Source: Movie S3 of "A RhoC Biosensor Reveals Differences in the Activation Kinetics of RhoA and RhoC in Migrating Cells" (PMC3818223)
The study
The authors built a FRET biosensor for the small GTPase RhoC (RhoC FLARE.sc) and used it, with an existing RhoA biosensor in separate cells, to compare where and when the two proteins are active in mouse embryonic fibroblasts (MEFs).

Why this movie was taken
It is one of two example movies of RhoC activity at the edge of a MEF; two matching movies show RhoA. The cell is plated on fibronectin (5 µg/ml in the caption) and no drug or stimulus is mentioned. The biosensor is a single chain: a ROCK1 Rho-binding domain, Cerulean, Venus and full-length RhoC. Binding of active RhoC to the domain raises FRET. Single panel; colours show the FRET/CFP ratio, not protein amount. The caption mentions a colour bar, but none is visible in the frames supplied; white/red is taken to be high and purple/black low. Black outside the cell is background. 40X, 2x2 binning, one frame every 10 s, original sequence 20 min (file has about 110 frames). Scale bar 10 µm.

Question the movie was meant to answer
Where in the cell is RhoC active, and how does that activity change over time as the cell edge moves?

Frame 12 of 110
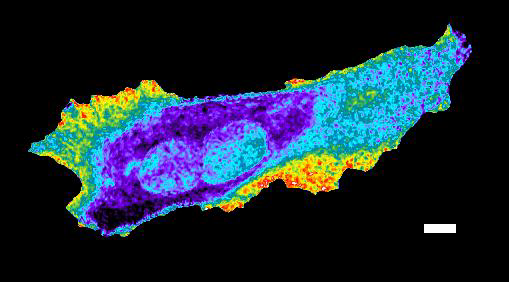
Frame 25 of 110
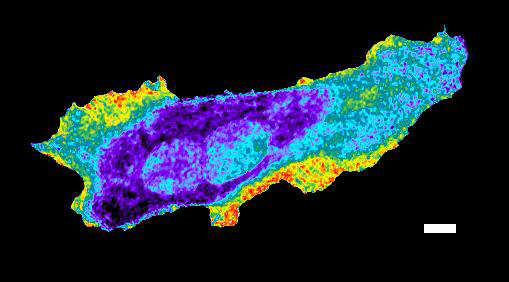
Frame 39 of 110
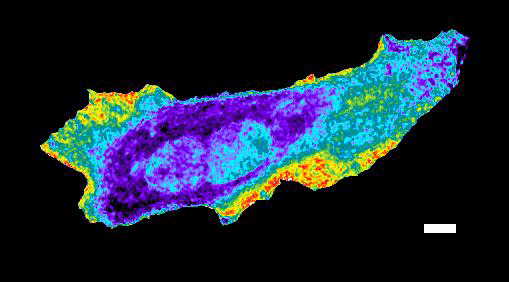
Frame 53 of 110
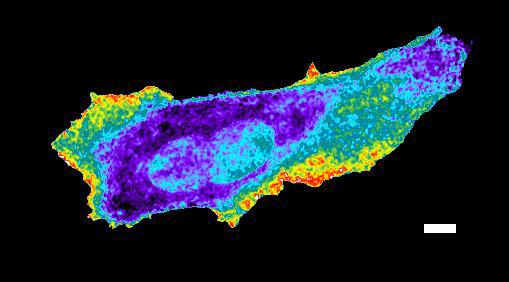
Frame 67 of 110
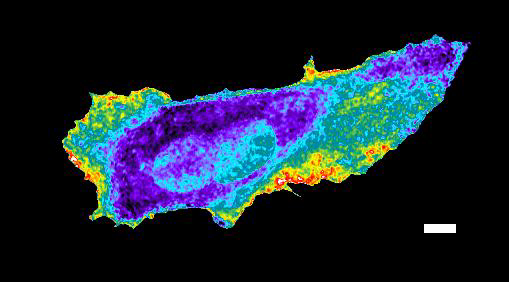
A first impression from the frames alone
RhoC switches on repeatedly at the same two protrusion sites. Seen: the lower site grows with high RhoC (frames 12-25), loses activity from its tip (about 32-44), recovers, dims near frame 67, refills by 81, partly collapses by 88-93, and regrows as a near-peak pointed extension by 107-110. The upper site goes from bump to spike (53), thin spike (72), broad active lobe (78-85), then narrows and quiets (100-110). Much of the intervening flank stays comparatively quiet. Inference: something local outlasts each cycle, such as a retained GEF, an adhesion or a membrane domain, giving an excitable or delayed-feedback site. The movie covers only a few cycles, so periodicity is not established.

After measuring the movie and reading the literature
RhoC flickers on lasting protrusions, not recurring hotspots
In the one fibroblast filmed here, one bump on the cell edge stays in place for about 15 minutes while RhoC activity at its tip falls and returns about three times, and a second bump lights up essentially once, so the movie does not show special spots that repeatedly restart protrusions.

Two tests limit this report. A retained GEF or adhesion cannot be tested because neither was imaged. And the edge coupling I use to explain the movie was not found in the second RhoC cell.

The first reader saw RhoC 'switch on repeatedly' at two protrusion sites. The shapes and colours are real, but repetition holds at one site of two, in one cell, and the idea of recurring privileged sites is not supported.

At the lower flank a blunt lobe grows with high FRET ratio in frames 12-25. Its tip turns blue at about 32-44, recovers near 52, darkens again at 64-72, refills by about 76-81 and ends as a bright pointed extension. On the laboratory's colour scale the tip goes 0.65-0.8, 0.25, 0.6, 0.25, 0.5, 0.84. However, this lobe never goes away: after frame 20 it stands at least 4.4 µm out, against about 1.9 µm before. These are fluctuations on a standing structure, so no memory across an absent state is needed.

The upper bump is active early, becomes a spike from about frame 48, then a lobe that stays. Its ratio shows one broad plateau. Nor is the intervening flank simply quiet: the margin beside the lower lobe is more active than the lobe (0.67 against 0.50), and the quiet stretches are where the cell body reaches the edge. A third protrusion forms in one of these late on.

Outward-movement events are no more clustered than chance on either flank (17 events, p=0.36; 11 events, p=0.59) or in Movie S4 (18 events, p=0.74). The test finds six events planted at one place but usually misses three, so it argues against strong reuse only.

What remains is that the lower tip brightens with extension, r 0.6-0.7, together with or slightly after it. After detrending, 69 flank windows average 0.22 against a null limit of 0.03. The lower site (0.36) and upper site (0.26) sit within the range of other active stretches (0.17-0.35), although some windows inside both sites are uncoupled. In S4 the value is 0.04, within its null. The source paper reports this RhoC-velocity correlation over 16 cells in Figure 3. Its lag is nearer zero than mine except in the outermost band.

Thin-edge error in the dark tips cannot be excluded without raw channels. Feedback- and GEF-driven Rho cycles are described elsewhere. My judgement: probably an ordinary example of RhoC-edge coupling on a long-lived lobe; the retained-site mechanism is untested speculation.

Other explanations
1. Retained GEF, adhesion or domain making a preferred excitable site (about 5%). For: about three tip rises on one lobe. Against: the lobe never disappears, so no memory across an absent state is needed; onsets do not cluster (lower 17 events, 16 close pairs versus 14.7 expected, p=0.36; upper 11, 5 versus 5.2, p=0.59; active margin only p about 0.9; S4 p=0.74). Power is only 0.15-0.26 for three planted events and 0.84-1.0 for six, so weak reuse is not excluded.
2. Ruffling, lift-off or thin-edge ratio error as main cause of the dark and bright tips (about 20%). For: sharp blue tip patches in frames 32-38 and 64-72; the authors report significant error in the outer 0-3 px; no raw channels. Against: patches are deeper than 3 px, and the 10-px tip shows the same coupling.
3. Unrelated fluctuation or slow shape change (about 5%). For: no coupling in S4. Against: detrended correlation exceeds the shifted null in S3.
4. Bleaching or display drift: rejected, cell-wide rank flat after frame 1.

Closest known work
PMC3818223 (opened; source, nearest): same movie, RhoC activity correlates with edge velocity; averages over windows, no site analysis. What is left as new: only a description of one lobe whose tip ratio falls and returns about three times in one cell.
PMC10724141 (opened, passages): A431 protrusion-retraction cycles with Rac in protrusion and Rho in retraction, Arhgef11/12 imaged at the edge; pan-Rho relocation sensor and opposite phase.
PMC7710677 (opened, passages): GEF-H1-dependent Rho pulses in U2OS from feedback; central attachment area, not protrusions, not RhoC.
PMC4766498 (opened, passages): RhoA, Rac1, Cdc42 in fibroblast protrusion and retraction; cites steady-state cycles with about 80 s persistence; no RhoC.
PMC7380942 (not opened; search abstract only): Rac1/Rho oscillations drive front protrusions and retractions.

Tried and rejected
Discrete cycles in the lower site's mean ratio: no peaks of prominence 0.06. Unusual number of ratio peaks at the two sites: 1-3 per 8-px window at the lower site, 1-2 at the upper, 0-3 elsewhere. Clustered protrusion onsets: none beyond chance in S3 or S4, limited power. RhoC-edge coupling in S4: not found (0.04, limit 0.05). Coupling in the quiet upper flank: a slow trend, 0.48 raw, 0.04 detrended. Ratio leading extension by minutes: not seen at the lower tip. Bleaching, duplicate frames: rejected.

